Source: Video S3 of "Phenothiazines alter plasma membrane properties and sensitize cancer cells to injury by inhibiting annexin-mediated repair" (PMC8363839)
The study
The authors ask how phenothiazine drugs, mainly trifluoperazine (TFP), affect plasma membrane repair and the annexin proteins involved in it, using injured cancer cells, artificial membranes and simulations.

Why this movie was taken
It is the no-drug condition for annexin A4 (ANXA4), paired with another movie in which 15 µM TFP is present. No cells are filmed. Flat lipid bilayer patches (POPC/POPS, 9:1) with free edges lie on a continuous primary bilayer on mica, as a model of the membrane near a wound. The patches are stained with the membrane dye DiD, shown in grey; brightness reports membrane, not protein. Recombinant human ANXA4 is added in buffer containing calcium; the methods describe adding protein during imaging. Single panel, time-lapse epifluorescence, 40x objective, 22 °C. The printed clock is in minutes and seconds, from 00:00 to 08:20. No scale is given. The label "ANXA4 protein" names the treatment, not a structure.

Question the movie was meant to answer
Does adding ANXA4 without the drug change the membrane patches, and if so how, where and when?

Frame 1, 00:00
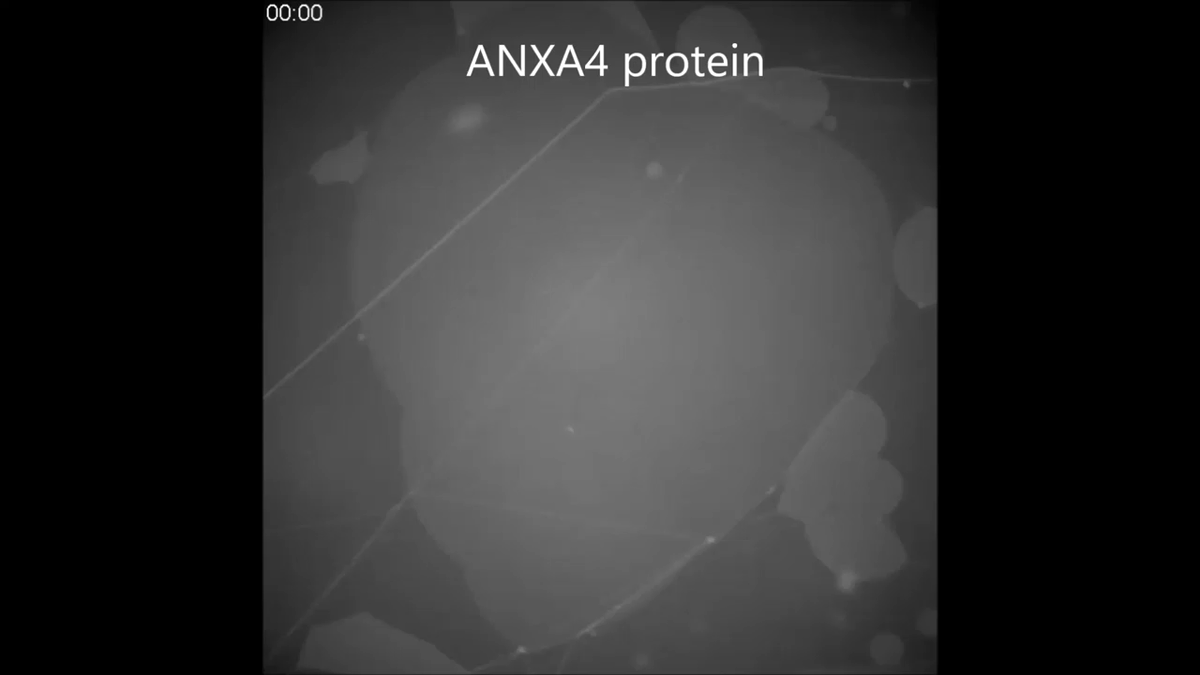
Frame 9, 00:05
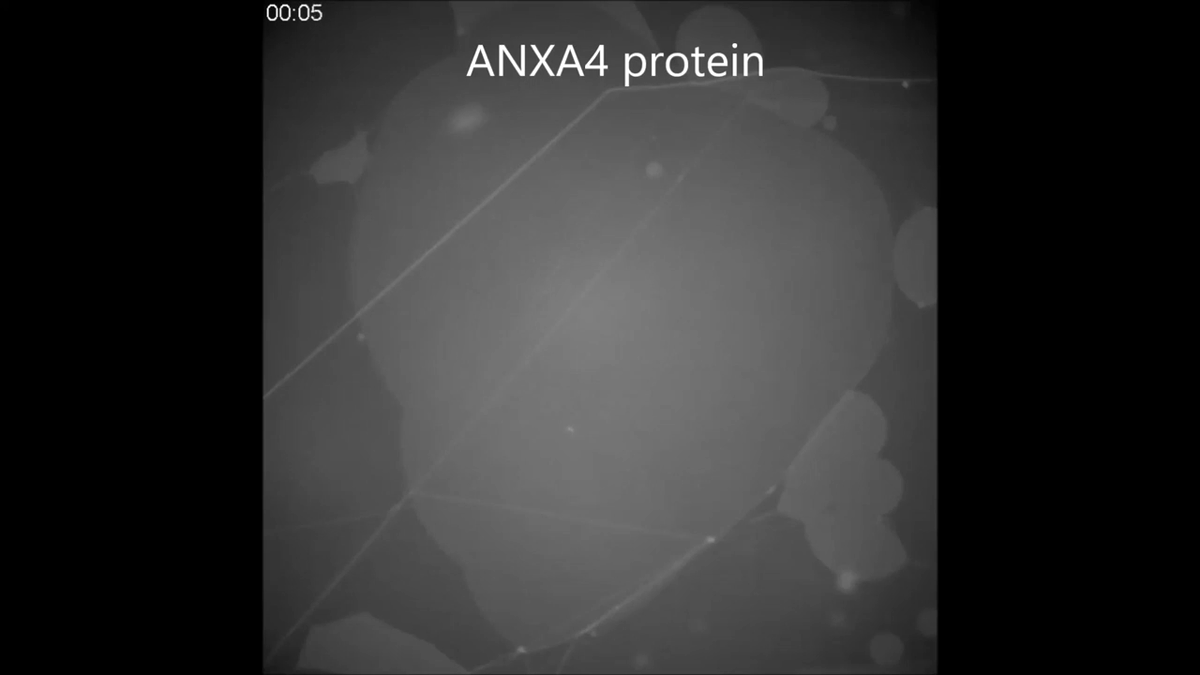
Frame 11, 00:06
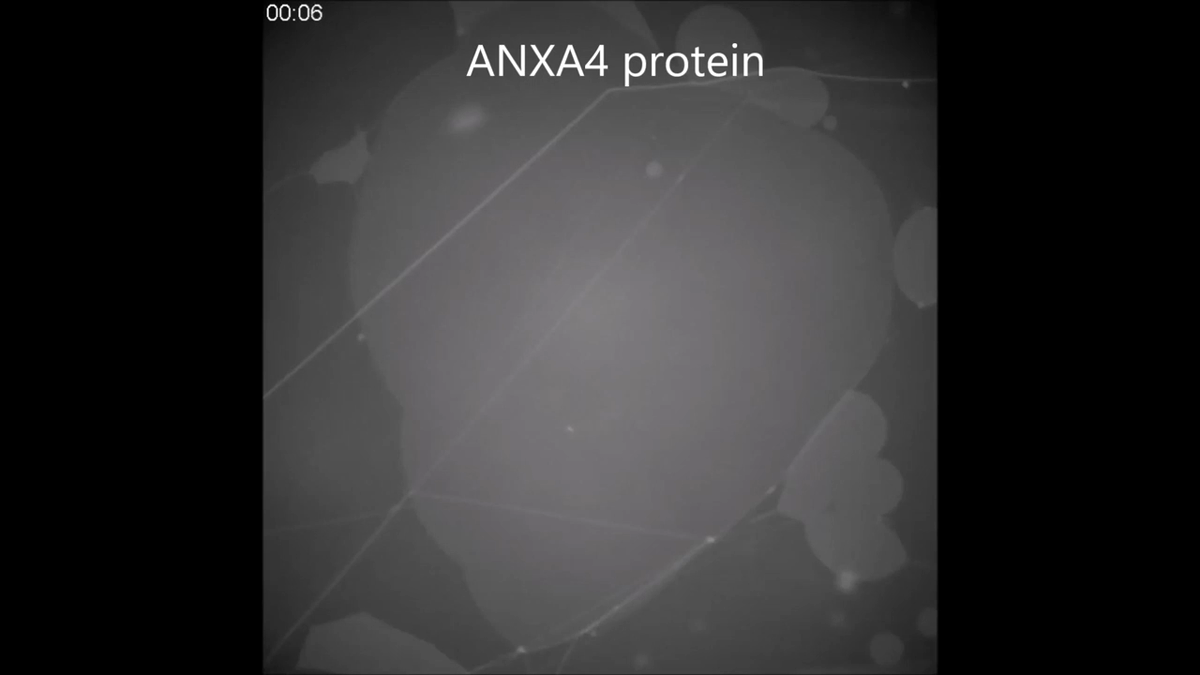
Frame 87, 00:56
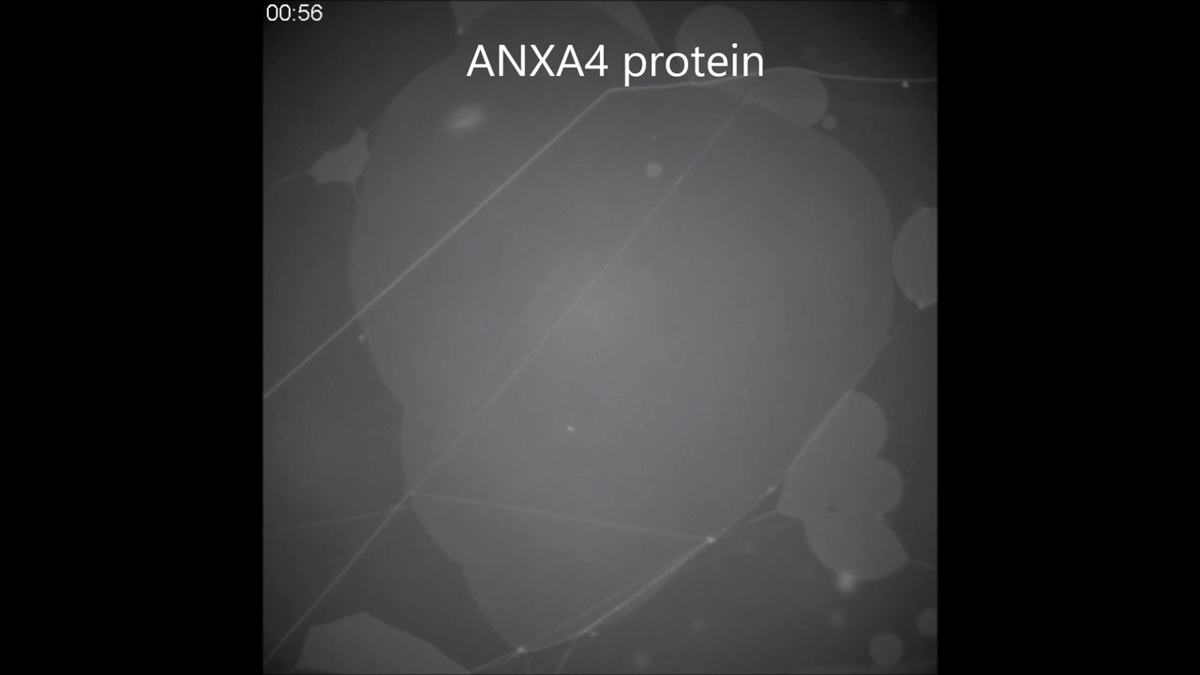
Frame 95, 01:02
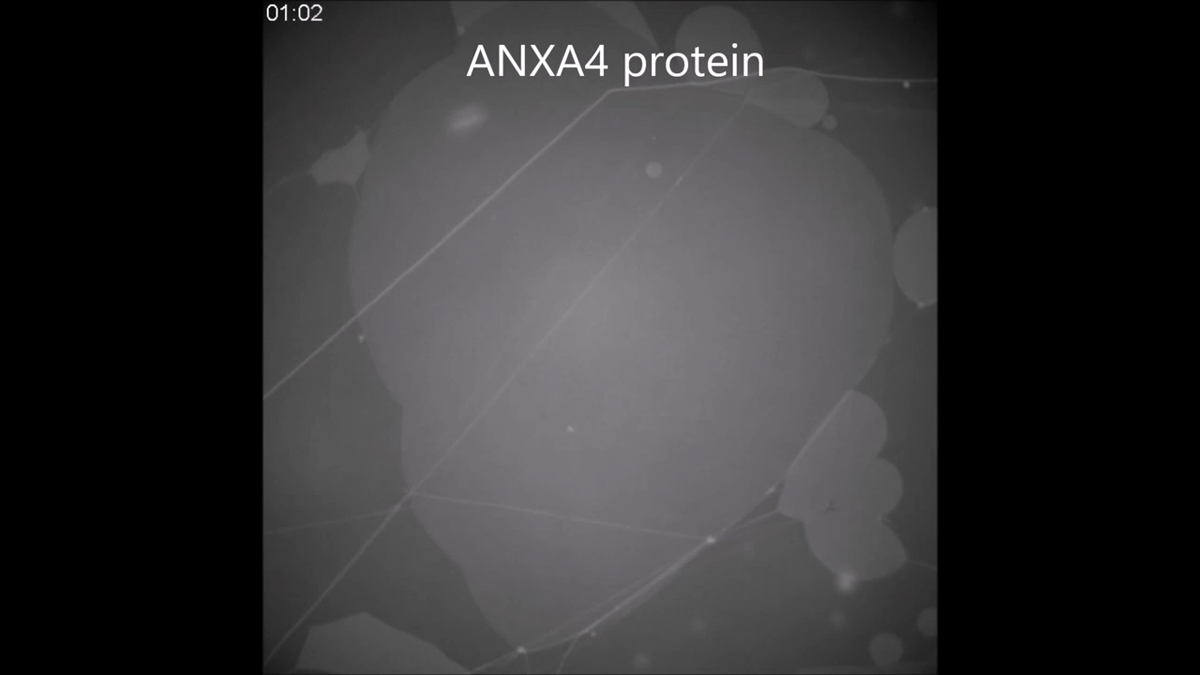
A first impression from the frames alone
A small disc survives the passing front in place and may have pinned a ridge. Seen: the disc is present from the start. The front has a kink at its position in frames 279-281. A faint flat remnant stays at nearly the same place beside the ridge from frame 301 on. The notes described the early disc and the late remnant separately; they are probably one object. A fainter speck just above it also seems to remain on the bared primary bilayer. A second early bright speck, lower in the patch, lies close to the later bend of the hooked ridge. Inference: the disc is tied to the primary bilayer, perhaps a small bilayer trapped beneath the patch or a tightly adhering spot, and such spots help decide where ridges anchor. It also has its own edge after exposure, yet does not visibly roll.

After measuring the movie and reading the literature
Rolling membrane leaves one small disc behind
In one movie, when annexin A4 rolls up a membrane sheet, one roughly 5 µm membrane disc already in the sheet's area is left flat and slightly shifted after the rolling edge passes, and the disc does not measurably hold that edge back.

ANXA4 is known to roll lipid patches up from their free edges. The question was whether a small disc in the large patch survives this and steers where the rolls come to rest.

The steering claim comes out negative. On the disc's row the front is level with, or ahead of, the neighbouring rows in frames 271-281, and its slow spell and jump are shared by the lobe. The ridge's lower cusp existed before the front reached the disc, and the upper part formed where two lobes met beyond it. Across six pre-existing spots, ridges and branch points are no nearer than to random points (p=0.80 and 0.59), with little power.

The survival claim holds for one disc of one. Before the front it is a sharp circle of 4.5-5 µm at (653.7,169.2); afterwards a partly hidden disc fits at (648.9,171.9) with similar excess brightness, equal to about 20%. A control fit through the same masks recovers position within 0.5 px, so the 1.6 µm shift is real: the disc is left behind but not fixed. A line beside it and one speck vanish when crossed, so it is not a compression ghost. Of six spots, three remain, one clearly goes and two cannot be decided. Both surviving specks end on thin strands to a ridge, which hints at local adhesion, untested.

What the disc is remains inference. Its persistence means it was not part of the rolled membrane. Judged against three patch edges its step is about one bilayer, but the drop at the spot itself when the patch leaves is smaller and would allow two. A single open bilayer beneath the patch and a flattened closed vesicle are about equally likely; a piece from above, set down, is also possible. Its failure to roll is easier for a vesicle, which has no free edge. I found no clean second example of a small open patch staying flat: the best candidate merged with a neighbour early.

There is no replicate. The one in-patch spot followed in the ANXA2 movie travels with its patch, and the TFP movies show no comparable front.

Fig. 3C prints the disc at 00:00 and 02:40 without comment and resolves no remnant at 07:15; the text does not mention it. The nearest paper, PMC6037701, already explains why a lower membrane can stay flat under ANXA4: adhesion beats curvature. What is left is one disc that stayed flat and slid a little: a modest single case, not evidence for ridge anchoring.

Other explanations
1) Flattened closed vesicle beneath the patch (part of the 0.6): no free edge, so no rolling; flat vesicles are described in this preparation (PMC5696365). Predicts twice the patch step: disfavoured by edge calibration, allowed by same-place calibration. 0.3.
2) Membrane on top of the patch, set down on the primary bilayer as the patch rolls: the 1.6 µm shift allows it; near-equal brightness does not exclude it. 0.2.
3) Membrane shed by the front at an adhesion spot, similar by chance: strands show that some material is left at two specks; similar excess and lower/right edge argue against. 0.1.
4) Other or compression ghost: 0.1 together; a pure ghost is very unlikely, since other features vanish and the disc lasts minutes.
Ridge placement: collision of two rolling lobes explains the ridge here (frames 281-287). Pinning by the disc 0.08. The speck at (570,429) beside a ridge bend could be anchoring, but it is 1 case and the six-spot test is at chance.

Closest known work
Nearest: PMC6037701 (opened, passages). Same: ANXA4/A5 rolling from discrete edge points, only where spontaneous curvature beats adhesion; the primary membrane binds ANXA4 yet stays flat; ANXA1/A2 blebbing starts at pre-existing defects. Left as new: one intermediate disc surviving, displaced, as the patch above or around it rolls away.
PMC5696365 (opened, passages): ANXA4 rolling, colliding rolls in AFM, flat vesicles beside patches. No surviving disc found.
PMC9800579 (opened, passages): with A1/A2 patch edges stay bound, with A6 parts stay unrolled; the authors say such incomplete rolling was not seen otherwise. Differs: crosslinkers present and the residue is the patch itself.
PMC7226303 (opened, passages): review; nothing on this found.
PMC5102442 (abstract only): pinning between stacked bilayers suspected to shape ruptures; no annexin.

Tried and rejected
Front delay at the disc: rejected. Ridges or branch points nearer spots than chance: rejected, 6 spots. Occlusion bias as the cause of the shift: rejected by a masked control fit. Free-radius fits after passage: unstable, replaced. Late small-speck excess in a check: wrong, the speck had left the aperture; peaks tracked instead. 'Both fainter specks vanish without trace': narrowed to 1 clear case. The disc at (832,122) as proof that small open patches stay flat: dropped, it merges too early. ANXA2 discs in S1 appear and grow after protein addition, so are another thing. First registration attempt failed on an argument and was rerun.

